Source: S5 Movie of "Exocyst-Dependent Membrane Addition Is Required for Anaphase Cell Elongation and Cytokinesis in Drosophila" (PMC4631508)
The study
The authors ask what the exocyst, a complex that tethers vesicles to the plasma membrane, does in cell division in Drosophila male germline cells. They film dividing primary spermatocytes in wild type and in two mutants, onr (exocyst subunit Exo84) and fun (subunit Sec8), and measure cell shape, volume and surface area from 3D segmentations.

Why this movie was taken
It is the onr mutant example, to be compared with matching wild-type and fun movies. Cells express PLCδ-PH-GFP (plasma membrane) and β-Tub-GFP (spindle and microtubules), imaged together in one channel, so both appear in the same grey scale. Live spinning disc confocal, one panel; several neighbouring cells are in view. Stacks were taken every 60 s with a 1 µm Z step; the file has 120 frames and no printed clock. Acquisition was at 0.166 µm per pixel, but the file may be rescaled. The caption gives a 10 µm scale bar, not visible in the first and last frames. Whether frames are single planes or projections is not stated.

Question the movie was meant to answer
How do the shape and outline of an onr mutant spermatocyte change over the time of division?

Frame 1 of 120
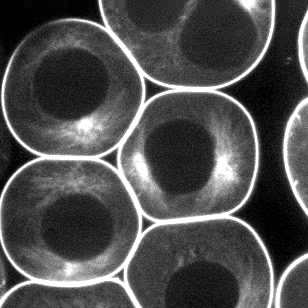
These are Drosophila primary spermatocytes, large germline cells about to enter meiosis I. PLCδ-PH-GFP binds PI(4,5)P2 and outlines each plasma membrane, while β-Tub-GFP marks the microtubules inside. Normally, centrosomes move to opposite sides of the nucleus, build a spindle, and anaphase is followed by elongation and an actomyosin furrow that splits the cell. One sphere-like cell becoming two needs more surface for the same volume, and the exocyst, which tethers vesicles to the plasma membrane, is a candidate for supplying it. In onr mutants its Exo84 subunit is compromised, so the test is whether these cells can elongate, furrow and stay divided.

At this point the cells are before division. The central cell has two strong asters flanking its nucleus, so its centrosomes have already separated, consistent with late prophase. The nucleus still excludes free tubulin, suggesting its envelope remains a barrier. The two cells beside it also have microtubule arrays on opposite sides of their nuclei, but weaker and less even, so they are probably slightly earlier. All are rounded, flattened only where they press on neighbours, with no furrow. The uppermost cell appears to hold two nuclei within one outline, possibly from an earlier failed division, though this frame cannot show that.

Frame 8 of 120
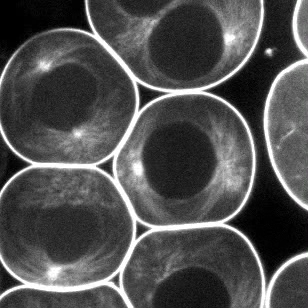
Two spermatocytes are probably starting to open their nuclei to the cytoplasm, the step that lets spindle microtubules reach the chromosomes. In the two cells beside the central one, the nuclear interior loses contrast with the cytoplasm, as if free tubulin were leaking in; both begin to fill at about the same time, some three to five minutes after the start, and the lower cell's nuclear edge is the first to become irregular. A shift in focal plane could contribute. In other work on fly spermatocytes, membranes persist around the spindle, so this would be partial opening. The upper of the two now shows two compact asters on opposite sides of its nucleus; the second may simply have come into focus.

The central cell still has a dark, sharp-edged nucleus between its asters, so I was probably wrong to place its neighbours earlier. The uppermost cell now has a clear aster beside one nucleus and microtubules between the two, supporting a binucleate cell.

Over about seven minutes no outline elongates or furrows, so the mutant's surface has not yet been challenged.

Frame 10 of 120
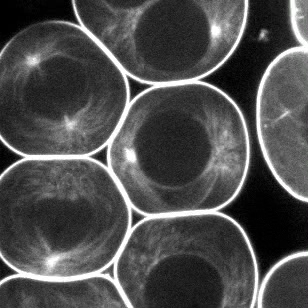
Microtubules from the asters now appear to be entering the nuclear space in the two cells beside the central one, which strengthens the reading that their nuclei are opening. In the lower cell, a straight bundle projects from its aster into the formerly dark nuclear region. In the upper cell, short fibres reach inward from both asters. In both, the dark area has become smaller and less regular. These are probably the first spindle fibres searching for chromosomes, growing through openings in the envelope near the poles. Fibres pushing in or passing over a still-closed envelope could look similar, but the spreading loss of nuclear contrast makes opening more likely.

The central cell still largely excludes tubulin from a round nucleus, so it lags behind these two. The nuclei of the uppermost cell also remain dark and sharply bounded.

No cell outline elongates or furrows, so losing Exo84 function has not visibly blocked these early spindle steps, and the demand for new surface is still to come.

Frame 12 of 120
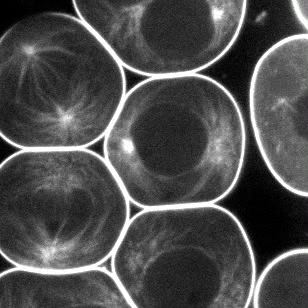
The upper of the two cells beside the central one has moved into early spindle assembly, probably prometaphase I. Within about two minutes its dark nucleus disappears, and long, separate microtubules fan from both asters into the space it occupied. This strongly supports the earlier reading that its nucleus was opening. Once tubulin can enter, the fibres can search for chromosomes and be stabilised at kinetochores, although chromosomes are unlabelled here. A focal shift is a weaker explanation, because both asters stay sharp and nearly the same distance apart.

The lower cell follows slightly behind: fibres from its sharper aster reach inward, while others curve around a smaller, patchier dark region, perhaps along remaining envelope membranes. The central cell's nucleus is now losing contrast too, so free tubulin is probably leaking in, but microtubules still skirt its round edge. In wild-type spermatocytes, microtubules likewise stay out of the nucleus for several minutes after the envelope begins to open (PMC5957430). Neighbouring cells therefore enter division minutes apart.

Neither advancing cell elongates or furrows. The onr mutation therefore leaves centrosome-driven spindle assembly able to begin, and the surface remains untested.

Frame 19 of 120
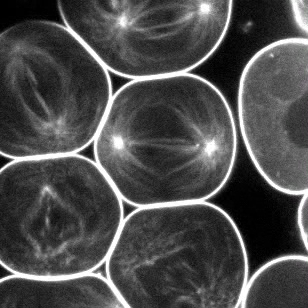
Microtubules now invade the nuclei of the remaining dividing cells: in the central and uppermost cells this takes about two to three minutes. In the central cell, microtubules that had skirted a fading nucleus enter it from both asters, then form bundles running almost pole to pole. The uppermost cell does the same between two bright asters, and the cell below the centre follows as its nuclear edge collapses. Such near-synchrony is typical of spermatocytes sharing a cyst, probably through common cytoplasm.

The two earlier cells have consolidated their spindles. In the upper one, loose fibres have gathered into a lens-shaped spindle. In the lower one, the broad asters fade and a diamond-shaped shell encloses a central streak, probably a kinetochore fibre; the shell is probably microtubules lining the membranes kept around fly spermatocyte spindles, although PH-labelled membrane could contribute and a focal shift may exaggerate the aster loss.

No cell elongates or furrows, so bipolar spindles form despite the onr mutation, and the surface is still untested.

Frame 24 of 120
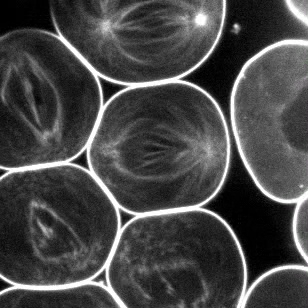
The dividing cells are turning open microtubule arrays into enclosed spindles, probably moving through prometaphase I as kinetochores stabilise bundles. In the central cell, the sparse pole-to-pole lines give way to several shorter bundles converging on the poles, inside a lens-shaped shell. Its asters fade, one before the other. Microtubules may be shifting from asters into the spindle, but tilt or focal drift could take each centrosome out of plane, and one aster of the uppermost cell stays bright.

The two earlier cells show sharper shells around central bundles, and the cell below the centre now has a similar shell. The uppermost cell gains bundles between its asters, while one pole also sends fibres away from this spindle, which fits a multipolar, binucleate cell.

The large cell beside the centre does not take part: it keeps a dark nucleus and diffuse tubulin, perhaps because it belongs to another cyst or another stage.

No dividing cell elongates or furrows, so the mutant's surface supply remains untested.

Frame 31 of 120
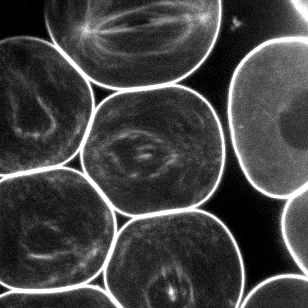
The dividing cells are probably still in prometaphase or metaphase I, sorting microtubules into fewer, thicker bundles while chromosomes are held on the spindle. In the uppermost cell, many fine fibres give way to a strong, nearly straight bundle between the poles, inside a lens-shaped shell. Its poles also move about a fifth farther apart, mostly in the last two to three minutes, through spindle growth or tilt into the plane. The bundle still spans the middle, so this is not evidence of anaphase.

In the central cell, the shell closes around short, thick bundles, probably kinetochore fibres. The cell below it gains a bright central bundle inside a narrower shell. The two earliest cells lose their inner bundles and parts of their shells, more likely because the spindles tilt or drift out of focus than because they collapse. One aster of the uppermost cell dims and recovers within minutes, so aster fading is weak evidence for microtubule redistribution.

No outline elongates or furrows, so the mutant's surface supply remains untested.

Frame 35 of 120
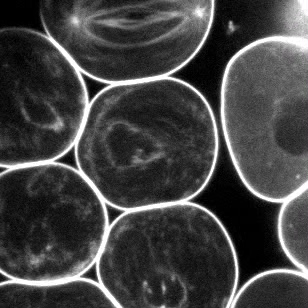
The dividing cells are still before anaphase, probably in late prometaphase or metaphase I, holding their spindles while kinetochore fibres settle. In the uppermost cell, the single pole-to-pole bundle gives way to thick bundles that reach inward from both poles and meet or overlap near the middle. This would fit opposing kinetochore fibres pulling on bivalents, though the chromosomes are unlabelled. The poles separate only slightly and the lens-shaped shell stays intact, so this is not spindle elongation. In the cell below the centre, the central bundle resolves into two or three short ones, probably separate kinetochore fibres.

The central cell's shell changes steadily from a lens to a teardrop, while its inner bundles shift toward one side near the pointed end. The spindle is probably tilting or rotating within the cell, or the focus is drifting. The shell shrinking and fading in the lower of the two earliest cells probably has the same cause.

The onr cells keep their rounded outlines, so the demand for extra surface has still not begun.

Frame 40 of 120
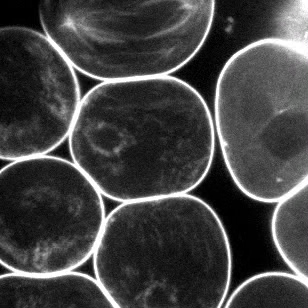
The uppermost cell has probably entered anaphase I. Over about three minutes the thick bundles that reached inward from both poles shorten back toward them, the middle of the spindle empties, and longer fibres curve along the sides outside the old shell. Kinetochore fibres shortening after bivalents separate, with microtubules growing toward the cortex, would do this, and the same sequence comes just before elongation in the matching wild-type movie. The chromosomes are unlabelled and the plane could be leaving the spindle core, but both asters stay in view. The poles, already near the cortex, move only slightly farther apart and the outline has not lengthened.

The central cell's shell shrinks steadily into a small ring while its inner bundles disappear, as expected if the plane now crosses one end of a spindle tilted out of it. Both earliest cells lose their remaining shells, leaving patchy signal toward the cortex, probably tubulin around out-of-plane asters.

The large undivided cell now shows a persistent focus with short fibres beside its dark nucleus, probably a centrosome or basal body.

The central cell becomes slightly longer than wide, because its width shrinks a little. No onr cell furrows.

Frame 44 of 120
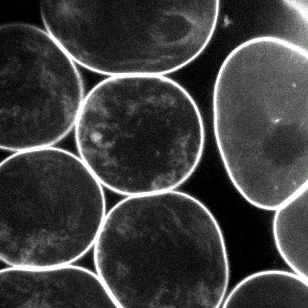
The central cell is narrowing in this plane just when anaphase would be expected. It loses about a tenth of its length, mostly within two minutes, and about 5% of its width, so the visible cross-section falls by about 15%. Its membrane stays thin and bright, which argues against a cut sliding toward one end of the cell, and the uppermost and large cells do not narrow with it. If its spindle points out of the plane, as the shrinking shell suggests, lengthening along that axis would narrow the cell here; rounding under cortical tension would look similar.

Its tubulin ring contracts toward the nearby cortex as a bright spot builds on that side, probably the plane reaching the spindle pole, though microtubules gathering there could contribute. The uppermost cell loses its long fibres, its far aster fades, and a dark disc with a bright ring forms beside its other pole. A similar ring lies under the aster of dividing cells in the matching wild-type movie, so this is probably the separated end of the spindle, where one chromosome set would gather and a nucleus reform.

No onr cell furrows, and the large cell's nucleus still excludes tubulin.

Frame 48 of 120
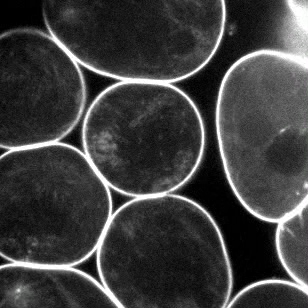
The central cell keeps narrowing, by about 6% both ways, and loses much of its contact with its upper neighbour. Its cross-section is now about a quarter smaller than eight minutes ago, while its membrane stays smooth, thin and bright, so the plane is probably still near its middle. Lengthening along a spindle that points out of the plane would do this, as would rounding under cortical tension; no furrow is visible in any cell.

The bright spot near the central cell's cortex opens into a small ring, then breaks into patches, which weakens my reading of a pole simply coming into focus. It could be the end of the spindle's membrane shell or a rearranging pole. A separate patch condenses into a straight band, probably microtubules or associated membrane.

The lowest cell shows a bright aster that appears within a minute and persists, so it probably entered the plane. The uppermost cell's ring loses its bright rim, but the dark disc stays beside the pole with fibres around it, as a reforming nucleus would. The large cell shows a paler disc, roughly 6 µm across, beside its darker nucleus. It could be a second nucleus, or a mitochondrial mass: in fly spermatids the fused mitochondria form a sphere of about 6 µm (PMC4181656). This cell may therefore already be past meiosis.

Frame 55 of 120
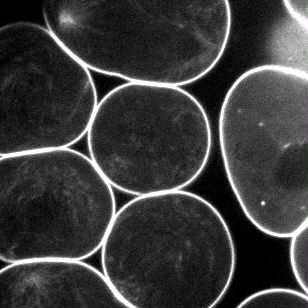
The dividing cells are changing shape, though none has a definite furrow. The uppermost cell is lengthening along the line between its poles, by about 6% since before its spindle emptied, which fits the start of anaphase B. Its aster brightens again over the last few minutes, while two bundles diverge from near its opposite cortex beside a dark disc. Its outline bends slightly inward over the space between its neighbours, perhaps an incipient furrow, slack membrane or pressure.

Of the two earliest cells, the upper one bulges out against the uppermost and central cells, its visible outline about 10% taller. The lower one flattens slightly, as fine microtubules arch around a dark interior. Astral fibres reaching the cortex could do this, but the chromosomes are unlabelled and crowding or focal drift could contribute.

The central cell reaches its smallest cross-section, nearly 30% below its value before narrowing, and then stops shrinking while its patches and straight band disperse. The cell below it rounds up and shows short fibres inside. The large cell still excludes tubulin from its nucleus.

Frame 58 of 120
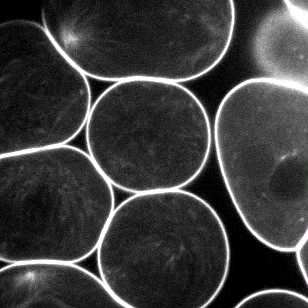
The uppermost cell continues to lengthen, reaching about a tenth more than before its spindle emptied, the clearest elongation so far in an onr cell. The small inward bend in its membrane smooths out within about two minutes as its contact with the central cell broadens, so that bend was probably pressure or slack membrane. The whole side between its poles is now flat to slightly concave, but this is not a furrow. The bulging earlier cell draws back by roughly 5%, so its change was not lasting.

The uppermost cell's aster moves inward along the cortex and its fibres now reach far into the cytoplasm, while the bundles near the opposite cortex fade. In the lowest cell, a diffuse aster sharpens within a minute and fibres arch around a dark area beneath it. Growing asters fit cells passing from anaphase into telophase, but the chromosomes are unlabelled and the centrosomes may simply be entering the plane.

The central cell widens slightly, so its narrowing has ended. The large cell shifts bodily, yet its nucleus still excludes tubulin beneath persistent centrosomal fibres, so it remains undivided.

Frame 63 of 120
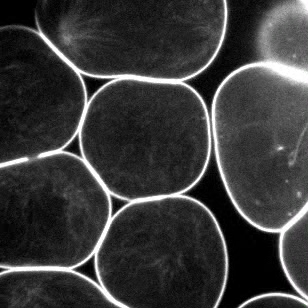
The two earliest cells now appear to be joined by an opening. Their shared membrane loses PLCδ-PH-GFP over a short stretch within the last minute, leaving a clean gap between bright ends. This is probably an intercellular bridge (ring canal) coming into the plane; sister spermatocytes normally share these, which would support common cytoplasm. A membrane rupture or fusion between mutant cells would look similar, and whether the gap stays or widens will help decide.

The central cell undoes its narrowing. It widens about 6% in both directions and flattens against its neighbours, as expected if an elongation out of the plane is relaxing, or if cortical tension is falling. The uppermost cell shows a second aster at its opposite cortex for about two minutes and keeps its extra length, about 8-10% over its earlier value. Its side facing the central cell becomes gently concave between the asters. This could be a shallow attempt at ingression, but the widening central cell presses exactly there.

The large cell's dark nucleus shrinks from view as a bright spot and curved line appear, with no spindle visible. Focal drift is likelier than nuclear opening. No cell makes a lasting furrow.

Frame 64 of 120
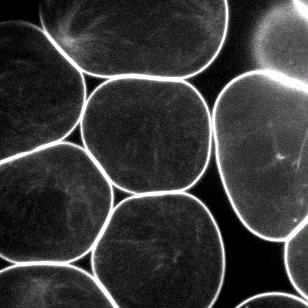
The shared membrane of the two earliest cells is continuous again after one minute, which argues against a lasting rupture or progressive fusion. The gap is more likely a small, stable opening such as a ring canal that briefly crossed the plane; these cells also shift upward slightly as the large undivided cell moves the other way, so the plane need not cut the same part of each. A small tear that resealed would look similar, so a ring canal remains probable rather than shown.

The uppermost cell's aster brightens, and its fibres spread farther and curve along the cortex, while fainter fibres persist at the opposite side. This could be astral growth late in division, or the centrosome returning to focus. The lower early cell shows a clearer, faint oval shell beside its dark interior, perhaps membrane or microtubules around organelles.

In the large cell, thin lines now radiate from the bright spot, so it is probably a centrosome or basal body. The uppermost cell keeps its modest extra length without elongating further, and no cell furrows.

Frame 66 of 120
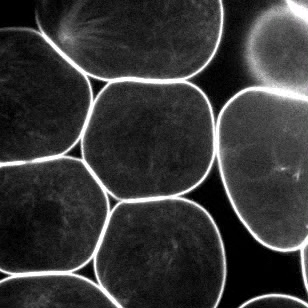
The opening between the two earliest cells is probably a ring canal, a lasting bridge through which sister cells share cytoplasm. A narrow break in PLCδ-PH-GFP reappears in their shared membrane and stays small for both minutes, with bright membrane on either side. Its size, about a micrometre or less, fits the 1-2 µm bridges of fly male germ cells (PMC8870657). A plane crossing a fixed bridge explains this coming and going better than repeated tearing and resealing, and progressive fusion should have widened it.

The uppermost cell's aster remains strong while its fibres straighten into a fan toward the interior; the opposite fibres fade, so two active poles are not visible together. In the lower early cell, the oval shell breaks into a streak and then patches, so it was not a lasting structure.

In the large undivided cell, a second bright tubulin focus sharpens beside the first; these could be a pair of centrosomes, or basal bodies if the cell is past meiosis.

The central cell widens about 3%. The uppermost cell is still longer than before its spindle emptied but gains nothing more, and no onr cell has a furrow.

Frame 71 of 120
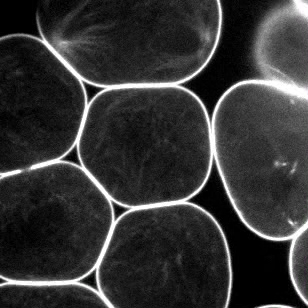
The uppermost cell now has two well-separated asters active together. The second builds up at the opposite cortex, mostly in the last two minutes, beside a dark disc with microtubules bowing around it. This fits telophase, with the disc probably a reforming nucleus: a disc in the same place beside the pole has come and gone since the spindle emptied, as it would near the edge of the plane. Yet the cell does not pinch between its asters. Its side facing the central cell is flat again, and its length begins to fall, so whatever elongation it made is not becoming a furrow.

The central cell regains faint long fibres, some reaching its lower cortex, and the cell below keeps two short bundles inside; neither furrows.

The large undivided cell shows a third, V-shaped tubulin focus near its lower cortex. Two centriole pairs are normal in a spermatocyte, so several foci suggest extra centrosomes from a failed division; if the cell is already past meiosis, they could instead be basal bodies.

The opening between the earliest cells stays small, as a ring canal should.

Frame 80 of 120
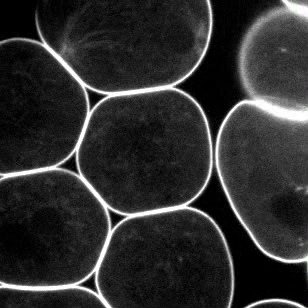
The uppermost cell is losing the elongation it made, without having furrowed, so its cytokinesis appears to be failing. Its second aster is brightest for a few minutes and then both asters fade, while the outline shortens by about 4-5% along the line between them, returning almost to its length before the spindle emptied. Anaphase elongation thus seems to begin in this onr cell but is not held.

The central cell's long fibres give way to diffuse tubulin, and the cell below keeps only faint traces of its bundles, as expected on leaving meiosis I; steady bleaching exaggerates this fading.

In the lower early cell, a round dark disc sharpens beside a second dark region, mostly after the midpoint, and the upper early cell briefly shows a small dark disc beside an aster. These may be nuclei reforming and excluding tubulin, although the plane could be meeting them or organelles.

The large cell again shows a dark nucleus between tubulin foci, so it remains undivided. Its membrane dents beneath its upper neighbour and recovers within a minute, which fits pressure rather than a furrow.

The suspected ring canal stays small and then leaves view.

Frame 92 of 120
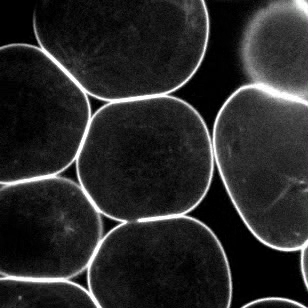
The dividing cells still make no furrow as their visible microtubules thin out, which continues to fit meiosis I exit without cytokinesis, although bleaching accounts for part of the dimming. The uppermost cell's asters brighten again before fading over about four minutes, then weakly return, so the fading I noted earlier was premature.

In the lower early cell, the dark disc gains a distinct rim with microtubules radiating from a focus beside it, supporting a reforming nucleus with its centrosome. Within the last two minutes an aster replaces the disc while the visible outline shrinks and its membrane dims, more likely a cut nearer the cell's end than rapid contraction.

The central cell and the one below now share a small gap in PLCδ-PH-GFP that persists for at least two minutes, probably another ring canal.

In the large cell, the dark nucleus leaves view and a straight bundle extends from the tubulin foci, running between paler round bodies. No second pole forms opposite, so this is unlikely to be a spindle; it may be microtubules along organelles, or a growing axoneme if the cell is a multinucleate spermatid.

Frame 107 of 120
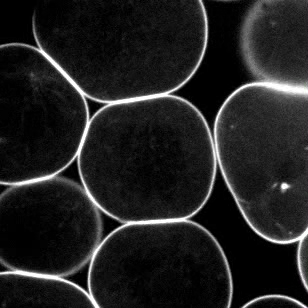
The dividing cells are probably settling back toward interphase as undivided cells, and none shows new elongation or a furrow. In the uppermost cell, the weak asters fade within the first several minutes and leave diffuse tubulin. The lower early cell's aster persists and is strong about ten minutes in, then disappears within roughly three minutes; its membrane dims and blurs as it goes, so a plane nearing the cell's end could explain the loss. The upper early cell regains a faint aster, so not all microtubule activity has ended.

The gap between the central cell and the one below repeatedly closes and reopens without widening, which favours a ring canal at the edge of the plane over membrane rupture.

In the large cell, the bundle gives way to clustered bright foci and a dark nucleus returns beside them, so this nucleus had only left the plane and no spindle has formed. The cell shifts away and back beneath its upper neighbour, reshaping its top, as expected from pressure rather than cytokinesis.

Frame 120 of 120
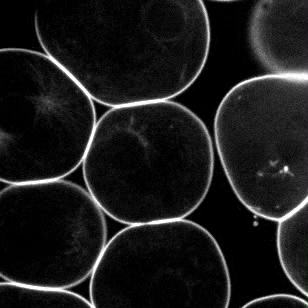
The dividing cells reach the end of the movie undivided, and more of them now appear to be rebuilding nuclei. In the uppermost cell, a round region that excludes tubulin, with a faint rim, comes and goes before standing out clearly. The central cell shows a similar dark disc with short microtubules at its edge, which disappears and then returns with fibres radiating from its rim. Both fit nuclei reforming beside centrosomes at the edge of the plane, though chromosomes and envelopes are unlabelled.

The upper early cell's aster strengthens in the last few minutes while a second focus persists at its other side, so my return-to-interphase reading was too simple; its centrosomes may be preparing for meiosis II.

The large cell's foci regain bundles and lose them, while its upper membrane angles and rounds again under its neighbour, still without a furrow.

These onr cells thus built spindles, and the uppermost one probably passed through anaphase and lengthened by about a tenth before shortening again, yet none kept a furrow. That fits failure of cytokinesis early, before deep ingression. Chromosomes are unlabelled, and surface supply needs the 3D measurements.

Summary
Spermatocytes divide by building a spindle, separating chromosomes, then elongating and furrowing, which requires more surface for the same volume. In these onr cells, where the exocyst subunit Exo84 is defective, the microtubule programme starts but no division in two follows. At 0 min, asters flank nuclei that exclude tubulin. Tubulin seems to leak into the first two nuclei at about 3-5 min and into the central one at 8-11 min; microtubules follow, and all the cells in view that divide have them inside by 18 min. Bipolar spindles enclosed in lens-shaped shells persist to roughly 34-39 min. In the uppermost cell the kinetochore fibres then shorten to both poles, probably anaphase I at 35-40 min. This cell lengthens by about a tenth up to 56-60 min, then shortens back by about 80-85 min. The central cell's cross-section shrinks by nearly 30% from 39 to 52 min, then largely recovers by 65 min. Large asters appear in some cells between about 54 and 90 min, then mostly fade, with bleaching exaggerating the loss. By 119 min some cells contain dark, partly rimmed discs, probably reforming nuclei, while the upper early cell has two microtubule foci. This fits meiotic exit without cytokinesis, though chromosomes are unlabelled. The large neighbouring cell never visibly divides.

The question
The movie answers partly. The onr outline changes modestly and reversibly. The uppermost cell lengthens by about 10% (frames 40-60), becomes gently concave where the central cell presses (frames 58-63), then shortens without a lasting furrow. The central cell narrows (frames 40-53), widens and flattens again (frames 58-66), and is still one cell at frame 120. In the matching wild-type movie cells elongate strongly and furrow deeply within about 15 minutes; in the fun movie a cell elongates, indents shallowly and then rounds up. The onr cells therefore seem to fail early, before much ingression, rather than by late regression. Spindles tilted out of this plane could hide more elongation, and 3D segmentations are needed to show whether surface area fails to increase.

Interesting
1. The central cell narrows at about the expected time of anaphase, then spreads again (frames 40-66). Its membrane stays thin and bright, so a cut sliding to the cell's end is unlikely. With its spindle apparently tilted, it may lengthen out of the plane and relax; changing cortical tension could look similar. Confidence is moderate. The 3D stacks, with myosin and chromosome markers, would test this.

2. Small gaps in the membrane between neighbours, about a micrometre wide, come and go without widening (frames 63-79 and 90-113). They are probably ring canals, which are 1-2 µm wide in fly male germ cells (PMC8870657) and could help synchronise neighbours. Confidence is moderate to high; membrane tears are less likely. A septin or Pavarotti marker, plus photobleaching to follow exchange between cells, would test this.

3. The large cell has several tubulin foci, one dark nucleus and several paler discs, but stays out of step (frames 48, 71, 96 and 120). It may be a spermatocyte with extra centrosomes, or a multinucleate spermatid with mitochondrial masses and basal bodies, left by failed divisions. The uppermost cell also began with two nuclei. Confidence is moderate for the uppermost cell and low for the large one. Centriole, mitochondrial and DNA labels would test this.

